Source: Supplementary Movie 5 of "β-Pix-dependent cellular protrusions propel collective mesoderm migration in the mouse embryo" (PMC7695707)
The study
The authors delete β-Pix (Arhgef7), a guanine nucleotide exchange factor for Rac1 and Cdc42, in mouse embryos and ask what it does in the mesoderm at gastrulation. They use live imaging of embryos at about E7.5 and of cultured mesoderm explants.

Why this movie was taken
It is the wild-type control in the explant experiments, to be compared with a similar movie of a β-Pix mutant cell. Nascent mesoderm was dissected from E7.5 embryos and cultured on fibronectin-coated glass. One wild-type cell on the free substrate is filmed by phase contrast in a single panel. There is no fluorescent marker; grey levels are phase contrast only. The supplement states one image per minute for 0.5 h, but this file has 16 frames, so the real interval between its frames is uncertain. No clock or scale bar is visible in the first and last frames.

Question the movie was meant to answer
Where around its edge does a wild-type mesoderm cell form protrusions, and how do these and the cell's shape and position change over time?

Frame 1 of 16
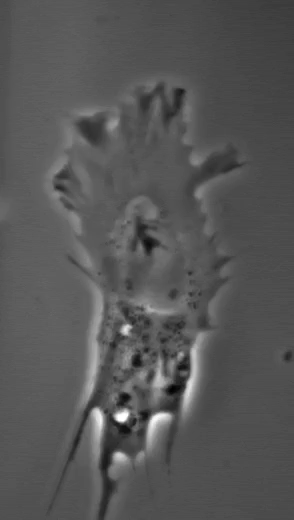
This is a single wild-type mesoderm cell, of the kind that leaves the epithelial epiblast at the primitive streak and migrates between epiblast and visceral endoderm. Here it crawls alone on fibronectin, gripping it through integrins. In migrating cells generally, Rac1 drives Arp2/3-branched actin into lamellipodia, Cdc42 supports filopodia and polarity, and myosin II contraction pulls the rear free. β-Pix activates both GTPases and localizes to adhesions, so this control shows how an unperturbed cell distributes protrusions before the mutant is compared.

The cell already looks polarized. It spreads a broad, thin lamella at one end, whose margin carries several separate lobes rather than one smooth front. The phase-dark, folded patches at their tips are probably ruffles, where the edge has lifted and thickened. Smaller spikes along the flanks are probably filopodia or retraction fibres. The large smooth region holding a dark, irregular body is probably the nucleus with its nucleolus, and granules and vacuoles crowd behind it. The opposite end narrows into long, tapering tails separated by concave, bright-haloed edges, as expected where membrane under tension spans between remaining adhesions. This suggests a leading lamella and a trailing rear, but a still frame cannot show which protrusions are growing or whether the cell is advancing.

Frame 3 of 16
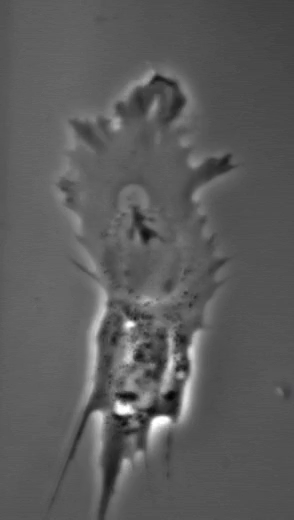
The cell is concentrating its advance at the front tip while its side lobes shrink. The foremost lobe fills in from separate folded ridges into one rounded lamellipodium, and its margin moves forward, as expected where branched actin polymerization outpaces retrograde flow. Its thick, phase-dark rim is probably membrane ruffling upward. The two lobes on the opposite flank from the long side arm narrow or pull in, and that arm's broad end thins to a forked tip, so these protrusions probably have weaker adhesion or less Rac activity.

The dark branched body and clear disc move forward about as far as the front margin does, while the granules behind them follow only slightly and the long tails keep their anchorage. The cell is therefore carrying its forward half along and stretching mainly behind it. A pale cleft lengthens along one side of the granular rear, possibly a fold or thinned strip under contractile tension.

The nuclear reading of the dark branched body is now doubtful: granules cluster around it beside a clear, round, vacuole-like disc, so it may be a perinuclear organelle cluster.

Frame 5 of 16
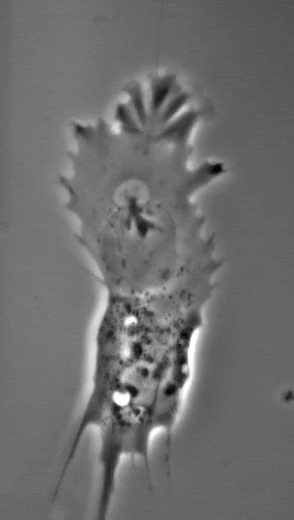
The cell is widening its leading lamellipodium more than advancing it. The rounded front reorganizes into a fan of dark radial ribs and spreads toward the side-arm flank, while its foremost margin barely moves. The ribs are probably actin bundles or folds formed as a thin sheet is pulled back against adhesions. From the tip, a very thin, straight process now projects far ahead, probably a long filopodium, although a fibre on the glass cannot be excluded. The side arm shortens and its fork collapses into a compact dark knob, and the opposite lobe also shrinks, so broad protrusion is being further restricted to the front.

The rear tails still hold, and the outermost concave edges between them fill backward, so the rear margin is partly spreading along its anchors rather than retracting. Meanwhile the branched body and the large bright droplets inside the cell body shift forward, consistent with contents being drawn toward the lamella before detachment. The pale rear cleft has largely closed, so it was probably a transient fold rather than lasting strain. A smooth oval contour now encloses much of the dark branched body, strengthening the case for a nucleus here, though that body's identity remains unclear.

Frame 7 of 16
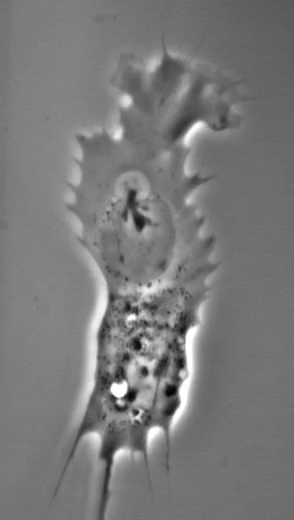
The cell's front resumes its advance and then turns. A thin, ragged lamellipodium grows beyond the ribbed fan, reaching forward first, then spreading sideways past the side-arm flank while its central tip draws back to a short spike. The ribs become fewer and fainter, so they were probably folds or actin bundles that flattened or were remodelled as the new sheet spread. The sheet is patchy and spiked, suggesting branched-actin growth with some bundled filopodia and incomplete adhesion. The long, thin process ahead can no longer be followed, but the forward tongue and then the spike lie on its line, so the sheet may have grown along it. It is too faint here to tell retraction of a filopodium from a fibre that stays in place.

Meanwhile the side arm collapses to a small spike, and the opposite flank draws in slightly between its anchored points. Broad protrusion is therefore concentrated at one end, perhaps through competition for Rac activity, actin or membrane. The rear tails remain attached, although the thickest one narrows; the edge beside the outermost tail still fills backward, while the middle edge starts to draw forward. The largest bright droplet again creeps forward. This fits tension along a cell whose rear has not let go.

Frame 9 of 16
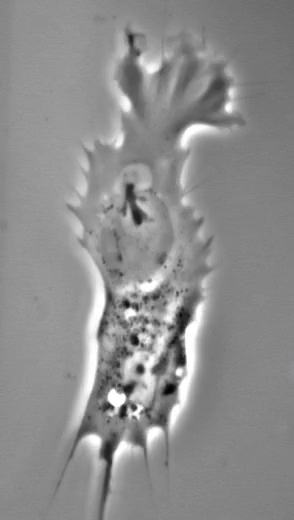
The cell breaks its single front into competing protrusions. The sheet first pulls back into strong radial ribs, with a cleft opening between them. The lobe farther from the old side arm then shoots forward, ending in a dark, folded ruffle, while the turned flank of the fan stalls and draws in slightly, leaving fine fibres ahead of its edge. These are probably retraction fibres or filopodia that remain attached. The long, fine process ahead of the central spike also shows again on its old line before fading, which favours a lasting attachment, or a fibre on the glass, over a filopodium that had fully retracted. Local Rac-driven actin growth probably alternates with myosin pull and retrograde flow, so the ribs' return suggests a repeating protrusion–folding cycle rather than one-time remodelling.

The side arm is now reduced to a hair-thin fibre, and the opposite shoulder narrows between its spikes, keeping broad protrusion at the front. The nuclear region and the granules behind it shift slightly forward together, and only the largest droplet slips rearward, so that droplet moves independently while the cell body as a whole is still drawn forward. The tails hold, so the cell continues to lengthen.

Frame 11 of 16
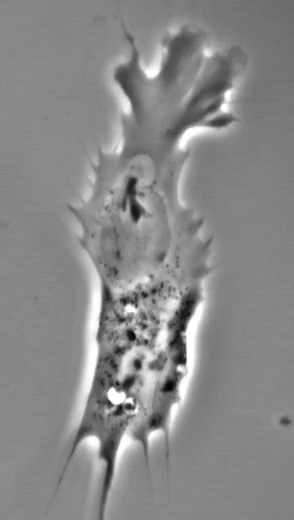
The cell resolves the competition at its front: the lobe that had just shot ahead collapses, while its neighbours grow. That lobe's folded ruffle first narrows to a wavy strand, then to a thin process ending in a fine fibre, leaving a blunt, dark shoulder behind. The ruffle was therefore probably poorly adhered membrane that folded back. Beside it, separated by a widened cleft, the central lobe fills into a rounded lamellipodium and advances modestly, and a pale, thin sheet emerges from the outer corner of the fan. Actin growth has probably shifted to these sites, so the turned flank had only paused. Its lowest spike thickens into a dark, spindle-shaped tip, probably by retracting or folding.

The nuclear region and the granules behind it again edge forward, while the large droplet barely moves. At the rear, the edge between the thickest tail and its neighbours draws forward into a pointed notch, and a pale strip runs from it into the granular rear. The rear margin is therefore beginning to pull in locally, probably under contractile tension, even though the tails themselves still hold.

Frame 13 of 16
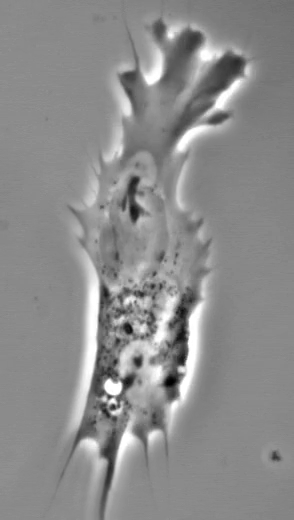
The cell's front shifts from spreading to narrowing and folding. The pale sheet at the outer corner of the fan does not persist: its lobe becomes a narrow, blunt finger with a dark tip and fine spikes. The central lobe also narrows and darkens, and the clefts deepen. A new thin protrusion nevertheless emerges from the central lobe's flank, along the line of the earlier long, fine process, then condenses into a dark knob with a faint fibre ahead of it. Actin assembly is therefore probably still starting new protrusions, while weak adhesion, retrograde flow and myosin pull keep them from becoming stable sheets. The earlier collapsed lobe now ends in a straighter fibre, suggesting tension on a remaining attachment.

At the rear, the pale strip broadens into a smooth, organelle-poor patch. This weakens the reading of that strip as a narrow tension fold; local flattening or a vacuole is also possible. The large droplet rounds up and moves forward, reversing its earlier slip. The front of the nuclear region has stopped advancing, but the granules behind it keep moving up, so the cell body is closing in on a stalled nucleus while the tails stay anchored.

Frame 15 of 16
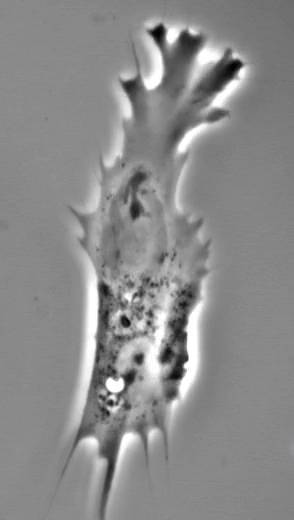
The cell is remodelling its front without advancing, and it still adds no broad protrusion elsewhere. The knob beside the central lobe flares into a dark, angular tip, the central lobe flattens and sprouts short corners, and the outer finger narrows to a darker end. Local actin growth at these tips is probably balanced by retrograde flow and myosin pull. The collapsed lobe's fibre shortens, suggesting that its far attachment let go, and fine spikes along that same flank withdraw.

Inside, the clear disc at the front of the nuclear region persists at first, then vanishes abruptly, leaving granules and a blurred end of the dark body. This favours a vacuole, perhaps a macropinosome, that collapsed or fused. Granules just behind stay sharp, so a whole-cell focus change is unlikely, though a local change in height is possible.

At the rear, the pointed cleft between tails rounds and fills, and granules enter the smooth patch. That favours reversible thinning over a single fixed vacuole there. The front of the nuclear region stays put while the granular body behind it still creeps forward between anchored tails, so the cell continues to gather its contents toward the front.

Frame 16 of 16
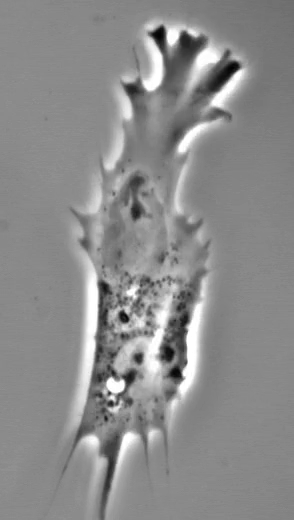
The cell ends the movie stretched between an active front and anchored tails. In this last step it makes only small adjustments at the front. The lowest spike of the fan loses its dark, spindle-shaped tip and thins into a backward-curving hook, as expected if a poorly attached end folds or is swept back. The outer finger condenses further, while the collapsed lobe's fibre thins and shortens again, supporting continued withdrawal.

Behind the nuclear region, granules rearrange quickly and some form a loose row along its rear border, probably through organelle transport or cytoplasmic flow. The dark flank beside the pale strip thins into separate bodies and the strip looks narrower, although slightly sharper focus may contribute. The large droplet and tails hardly move.

Across the movie, this wild-type cell increasingly confines broad protrusion to one end. Repeated growth and folding there carry the cell body slowly forward, by about a third of the length of its nuclear region, while the front gains about twice that and the tails stay fixed. One unlabelled cell cannot show whether β-Pix causes that restriction.

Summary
A migrating mesoderm cell moves by pushing actin-rich protrusions forward, gripping fibronectin through integrins, and pulling its rear free. This cell did the first step vigorously, moved its body forward slowly, and did not release its tails. The frame interval is uncertain: if the 16 frames span the stated 0.5 h, each step is about 2 min.

In frame 1 the cell had a broad lamella with front and side lobes, opposite long tails. By frame 5 the front had become a ribbed fan while the side lobes shrank. Through frames 7–9 the front extended well ahead and turned, and the side arm dwindled to a fibre. From frame 9 the fan split. One lobe collapsed by frame 11, and by frames 13–16 the others had narrowed into dark-tipped fingers with little further advance.

The nuclear region moved forward by about a third of its own length, mostly before frame 9, and the granules behind it kept following to the end. The front gained about twice that distance while the tails held, so the cell became longer and narrower. Actin growth, retrograde flow and myosin pull probably drove these changes; no molecule was imaged.

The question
The movie answers partly. It shows clearly where this cell protrudes: broad protrusions occupy the front and both forward flanks in frame 1, then become confined to the front by frames 7–9 and stay there through frame 16. The flanks keep short spikes, and the rear keeps tails without forming a lamellipodium, although its outermost concave edges fill backward early on. Shape changes from broad to elongated, with a narrow neck behind the fan (frames 9–16); the cell's width behind the front roughly halves. Position changes slowly: the front advances mostly between frames 5 and 9, the cell body follows throughout, and the rear margin between the middle tails draws forward from about frame 6, while the tails stay fixed.

Speed and protrusion lifetime remain uncertain without scale or reliable timing. One control cell cannot establish typical wild-type behaviour or β-Pix's role.

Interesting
1. The front repeatedly spreads and folds: ribs appear by frame 4, fade by frame 7, return in frames 8–9, and fingers follow. Adhesion may lag behind actin growth; in keratocytes, low adhesion makes protrusion and retraction highly variable (PMC3086868). New protrusions also appear along the line of a long, fine process (frames 4–8 and 12–14); in fibroblasts, lamellipodia that overrun filopodia extend the adhesions along their shafts (PMC4167701). The pattern is clear, the cause only probable. Image F-actin and paxillin together, and vary fibronectin density.

2. A clear disc beside the dark branched body lasts from frame 1 through frame 14 and is gone in frame 15. It may be a vacuole or macropinosome that fused or collapsed. Confidence is low to moderate: nearby granules stay sharp, but a local change in height could contribute. Use fluorescent dextran, a membrane dye and a nuclear label, with z-stacks.

3. The cell body advances while its rear edge behaves unevenly: the outermost concave edges fill backward (mostly frames 3–8), whereas the middle edge draws forward (about frames 6–14), all between tails that stay in place. Front traction may therefore move the body before the rear adhesions release. The geometry is fairly clear; the mechanism is a guess, and the thickest tail's end lies outside the field. Measure traction forces and adhesion turnover, cut tails by laser, and inhibit ROCK or myosin II.

